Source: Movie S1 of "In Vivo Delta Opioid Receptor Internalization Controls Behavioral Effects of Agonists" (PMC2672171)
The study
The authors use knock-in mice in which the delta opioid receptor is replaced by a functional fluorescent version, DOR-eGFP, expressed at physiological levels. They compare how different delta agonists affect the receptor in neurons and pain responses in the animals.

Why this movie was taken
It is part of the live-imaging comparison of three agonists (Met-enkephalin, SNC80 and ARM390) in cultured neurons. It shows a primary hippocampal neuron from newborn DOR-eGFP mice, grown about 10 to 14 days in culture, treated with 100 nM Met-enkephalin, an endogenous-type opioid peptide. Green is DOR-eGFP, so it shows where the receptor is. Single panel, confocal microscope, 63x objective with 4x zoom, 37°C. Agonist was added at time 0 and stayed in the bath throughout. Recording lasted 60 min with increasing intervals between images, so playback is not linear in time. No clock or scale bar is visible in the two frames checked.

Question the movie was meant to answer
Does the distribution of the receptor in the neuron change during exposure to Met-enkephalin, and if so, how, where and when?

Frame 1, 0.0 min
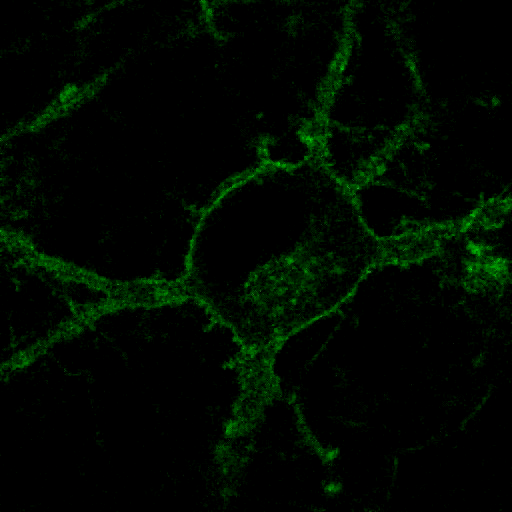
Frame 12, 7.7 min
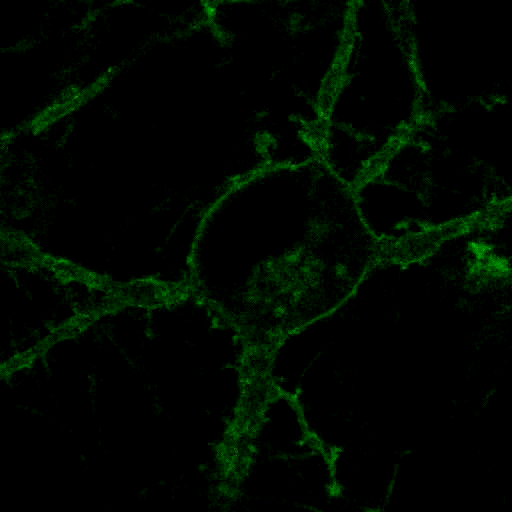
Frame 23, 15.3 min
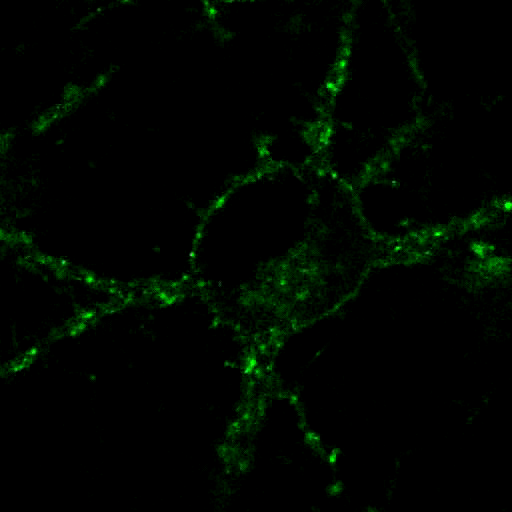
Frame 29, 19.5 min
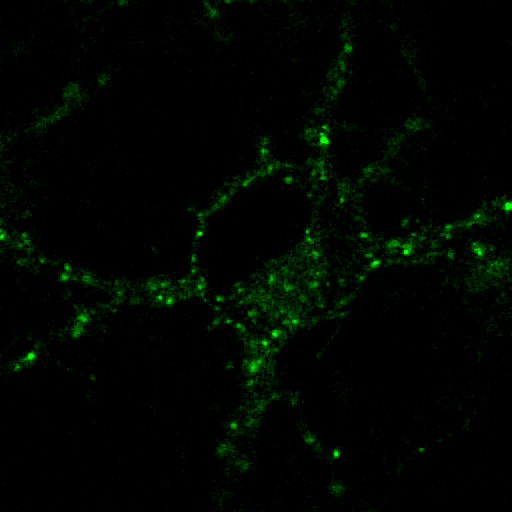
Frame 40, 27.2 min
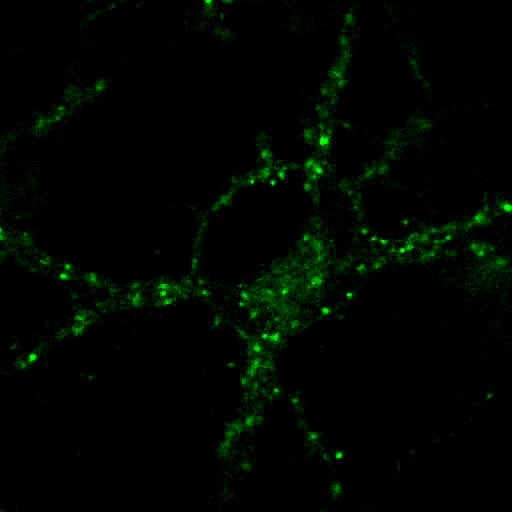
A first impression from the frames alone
The perinuclear receptor pool keeps growing long after the surface shift, in its diffuse background as well as its puncta. Seen: the smooth surface lining is mostly gone by about 20 min, but the pool continues to brighten to 60 min (about twofold by 30 min and threefold by the end, from the earlier notes), while dendrites change much less. The gain is not only discrete spots, because the hazy background between them also rises. Inference: internalized receptor may collect slowly in crowded, unresolved endosomes or lysosomes. A diffuse rise could instead mean that agonist raises receptor synthesis or slows its export, which a simple uptake-and-degrade picture does not predict. Focus drift could exaggerate the gain, but the pool stays brighter when the outer processes are back near their early brightness.

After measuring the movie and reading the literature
Internalized opioid receptor gathers slowly beside the nucleus
In one nerve cell given an opioid peptide, receptor signal beside the nucleus kept building up long after the receptor left the smooth cell surface, most likely because swallowed receptor slowly gathers there, although the movie does not test the cause.

The cause of the build-up cannot be tested in these files: there is no organelle marker, surface label, z-stack, vehicle or synthesis block. What can be seen is that in this one hippocampal neuron, receptor signal beside the nucleus keeps growing after Met-enkephalin has broken up the smooth surface lining. Pool brightness falls slightly over the first 20 frames, then climbs from about 23 to 94 grey levels, 3.4 times its start. Changing the measured region leaves 3.1-3.3x. Left dendrites and an outer process end where they began, though the apical dendrite gains 1.46x.

Focus or gain shifts contribute. They are obvious at frames 42-43, and nuclear area shrinks early. They do not readily explain frames 49-84, when the pool grows 1.38-fold while processes change by 0.59-1.13. The fold change itself is soft, because black level is clipped and the last three frames partly saturate.

The other movies give moderate support. Raw pool signal rises in 3 of 3 internalizing cells (3.2x here, 3.3x with SNC80, 2.3x with 1 uM ARM390) and by only 1.17x in the one non-internalizing cell. The control is not clean. Measured against two of its three dendrites, that cell's pool also gains, up to 1.5x, overlapping the lowest SNC80 value of 1.3x. Late growth is clear in the SNC80 cell and weak in the 1 uM ARM390 cell.

Two points need correcting. The sheet minutes are not real time: the paper's 5 min panel resembles frames 24-28 by eye, and its half-time is 2.87 min. And the haze is not separate evidence. Background keeps a nearly fixed share of the pool signal, 0.69 to 0.73, and crowded blurred vesicles alone can produce such a share.

The best reading, an inference at about 75%, is slow gathering of internalized receptor in crowded perinuclear endosomes and lysosomes. The paper shows this cell's bright pool at 60 min and lysosome overlap at 120 min in striatal neurons, and plots raised intracellular fluorescence in tissue hours after SNC80. Work with the same allele finds raised LAMP1 overlap at 60 min with another agonist. Golgi retention of this receptor is known under NGF. Nothing here favours it, but one optical section cannot exclude it.

The finding is real but largely ordinary: visible in the source figures, with only its time course and spot/background share unreported there.

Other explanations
1. Focus or gain change alone: about 15%. For: the step at frames 42-43, loss of nuclear area early, and S3, where neighbouring haze tripled (13 to 41) and background rose 5.4 to 8.8. Against: frames 49-84 pool x1.38 while processes change x0.59-1.13, nuclear outline stable from frame 55. It probably enlarges the measured fold change.
2. Raised synthesis or slowed Golgi export as main cause: about 5%; a minor share is not excluded. For: DOR can be held in a Golgi pool in neurons and NGF-treated PC12 cells; section total rises. Against: onset within minutes is fast for newly made, folded eGFP (established knowledge); little gain in S3, though that drug dose may signal weakly and is not a vehicle control.
3. Return of endosomes to the Golgi: about 5% as main destination. TSH receptor does this in thyroid cells (PMC5585343, search opening only). Not separable from lysosomal clustering without markers.
4. Autofluorescence: under 3%; possible for the S3 neighbour haze, but here debris dims while the pool grows.
5. Bleaching works against the rise.

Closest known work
Nearest: PMC2672171 (source; opened). Same cell with bright pool at 60 min, lysosome overlap, and raised intracellular fluorescence in tissue. Left as new: only the continuous time course and the near-constant spot/background share.
PMC7583997 (opened): same DOR-eGFP allele, hippocampal cultures, mostly intracellular at 30 and 60 min, raised LAMP1 overlap at 60 min. Differs: agonist CYM51010, fixed cells, no pool curve.
PMC8208814 (opened): newly made DOR held in an intracellular/Golgi pool. Differs: driven by NGF or PI3K inhibition, not by agonist.
PMC9745132 (opened): NTSR1-Venus knock-in hippocampal neurons, endosomal receptor to 60 min. Differs: other receptor, early-endosome counts.
PMC5585343 (search opening only): internalized TSH receptor moves to the trans-Golgi network in thyroid cells.

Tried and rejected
- Mass balance: not conserved in one section, so uninformative.
- A clean 'absent in S3' control: rejected as stated. Raw gain is small (1.17x), but relative to two of three dendrites the S3 pool does gain.
- Lower-right rim profile: path misplaced (variation 0.59 in frames 1-6), not used.
- Separating true haze from blurred vesicles: simulation and autocorrelation cannot decide.
- Numerical match of the figure's 5 min panel: no figure file in the sandbox; by eye only.
- Searches for agonist-driven DOR synthesis or Golgi retention within an hour: nothing direct found.

